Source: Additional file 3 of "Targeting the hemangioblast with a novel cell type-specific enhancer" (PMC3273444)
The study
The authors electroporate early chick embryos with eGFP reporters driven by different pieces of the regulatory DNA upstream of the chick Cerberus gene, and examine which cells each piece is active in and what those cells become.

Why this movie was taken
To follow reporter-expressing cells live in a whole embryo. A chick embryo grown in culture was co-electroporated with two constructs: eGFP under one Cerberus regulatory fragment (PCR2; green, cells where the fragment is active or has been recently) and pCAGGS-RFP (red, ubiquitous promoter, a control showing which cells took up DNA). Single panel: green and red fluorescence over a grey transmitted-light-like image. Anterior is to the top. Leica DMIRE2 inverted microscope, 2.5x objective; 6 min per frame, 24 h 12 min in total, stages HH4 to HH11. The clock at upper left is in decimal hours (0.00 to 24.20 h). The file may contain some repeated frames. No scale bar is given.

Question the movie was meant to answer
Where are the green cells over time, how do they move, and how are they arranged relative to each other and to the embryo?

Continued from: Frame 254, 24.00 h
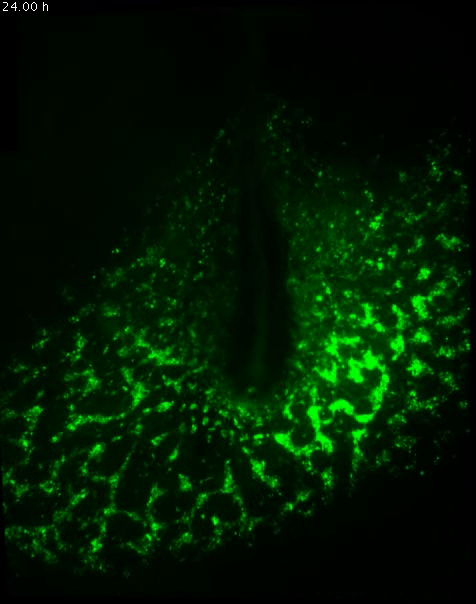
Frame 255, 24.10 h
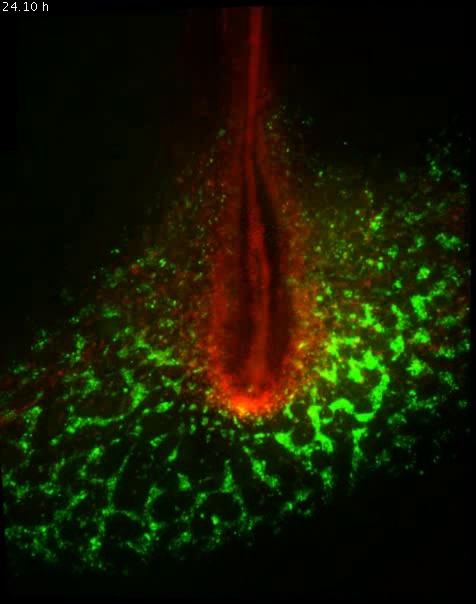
The PCR2-active meshwork does not rearrange in these six minutes, but RFP, displayed again, shows which tissues took up DNA. Its sudden appearance is a display change, not new expression. A smooth RFP-marked cord runs along the axis, probably notochord or overlying neural midline left by the regressing node, and contains almost no eGFP. Poor DNA uptake, which I left open at 8.70 h, therefore cannot explain the silence of this cord. PCR2 is probably inactive there, as in the RFP-rich, eGFP-poor anterior tissue seen early on. The strips beside the cord, probably still-open neural plate, keep mostly half to two-thirds of its RFP, more than the eGFP-rich outer mesh does. Their lack of eGFP therefore also points to inactive PCR2, although blurred light from the cord may add to their RFP.

RFP is strongest at the axis's caudal end, probably the remaining node and streak, where some eGFP overlaps it. The flanking tissue mixes RFP with fine eGFP points, whereas the outer cords show strong eGFP but little RFP. Those mesh cells probably drive PCR2 strongly or have diluted their RFP, though bright eGFP could mask it.

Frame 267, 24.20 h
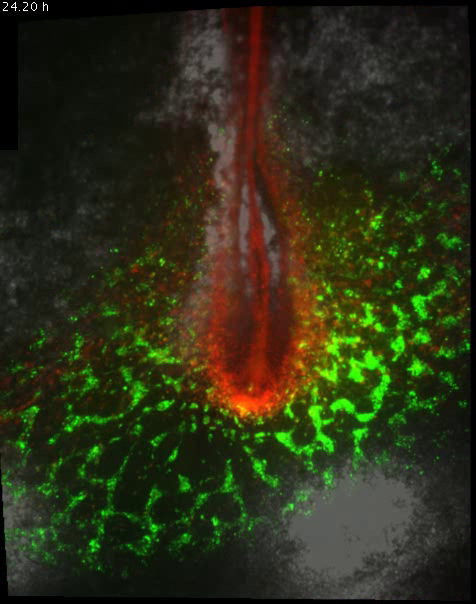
The PCR2-active meshwork does not measurably rearrange over these last six minutes: cords, rings and the separate cells behind the axis match one to one, and RFP keeps its pattern. The returning grey layer adds anatomy, not an event. The embryo's elongated axis follows the RFP-marked cord, with paired pale slivers beside it that may outline neural plate or folds. The strips in the corridor therefore probably contain axial tissue that took up DNA but does not drive PCR2.

PCR2-active cells end up flanking and behind this axis, from fine scattered points near it to coarse cords farther out. A few marginal clumps overlap the edge of a pale posterior region, perhaps area opaca, but the saturated grey image cannot confirm that. Across the movie, PCR2-active cells spread outward from the posterior embryo and assembled largely in place. Extraembryonic, blood- and vessel-forming mesoderm is the likeliest identity: related Hb reporter cells express VEGFR2 at HH5 (PMC5850097), and in the companion movie PCR2-eGFP cells fill blood islands. In this embryo no lineage marker, lumen or flow shows it.

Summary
The chick embryo gastrulates and extends its axis while PCR2-active cells spread from its posterior half and assemble into a network. At 0 h, eGFP is barely detectable. By 1.9 h, over a hundred posterior cells express it, while the RFP-rich tissue anterior to them stays nearly silent. By 5.2 h, many more cells form a U with two forward wings, probably ingressed mesoderm leaving the streak; the wings lengthen at first mainly as new cells light up ahead of older ones. From 5 to 9 h, the field lengthens as the dense central patch, probably streak or node-region tissue, moves posteriorly; from 9 to 12 h, it widens by a third and lengthens by a quarter, so migration and embryo expansion both likely contribute. From about 13 h, cells clump nearly in place, linking into cords and rings by 15.8 h and a meshwork by 17.3–19.4 h. From 19 to 24 h, cords sharpen, gaps enlarge, some links part and the field lengthens by about a tenth. Blood- and vessel-forming mesoderm is likely, since a related reporter marks VEGFR2-positive cells at HH5 (PMC5850097) and PCR2-eGFP marks blood islands in a companion movie, but this embryo carries no lineage marker. Stable eGFP records past as well as current PCR2 activity.

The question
Partly answered. Position and arrangement are clear: PCR2-active cells begin scattered in the posterior area pellucida (1.90–2.00 h), form a U around an eGFP-poor anterior midline (5.20 h), then flank and lie behind the axis as clumps, cords and rings (15.80–24.20 h). At 24.10–24.20 h, the RFP-marked axial cord and the strips beside it have almost no eGFP, so missing DNA is unlikely to explain their silence. Movement is only partly resolved: the population spreads outward early, then mostly links up in place while the sheet is stretched, first sideways (17.8–21.3 h), then along the axis (19.4–24.0 h). Drift, rotation and image alignment obscure individual paths. Germ layer, cell identity and current enhancer activity are not shown.

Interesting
First, PCR2 activity differs from known Cerberus expression in hypoblast and anterior mesendoderm. The isolated fragment may lack repressor sites. The posterior bias is clear and agrees with other embryos carrying a related reporter (PMC5850097); the cause is a guess. Compare eGFP RNA with Cerberus in situ hybridisation, and add neighbouring fragments.

Second, outer cells join cords, while finely scattered cells near the axis and many rounded cells behind it stay mostly separate through 24 h. They could differ in germ layer, fate or time of ingression; in other chick embryos the related enhancer is also active in lateral plate mesoderm inside the embryo, and blood islands near the body form only endothelium (PMC7717972). The difference is fairly certain, its cause unknown. Section embryos and stain for endothelial, blood and endoderm markers; photoconvert early and late ingressing cells.

Third, several gaps enlarge more than the surrounding tissue stretches (19.4–21.3 h), then some links part. This could be vascular remodelling by fusing spaces, as plexus gaps come and go in quail embryos (PMC2939056), or tension tearing weak joints; confidence is moderate because dimming can hide links. Image at higher magnification with a membrane or endothelial reporter, release tension by cutting, and block VEGF signalling.

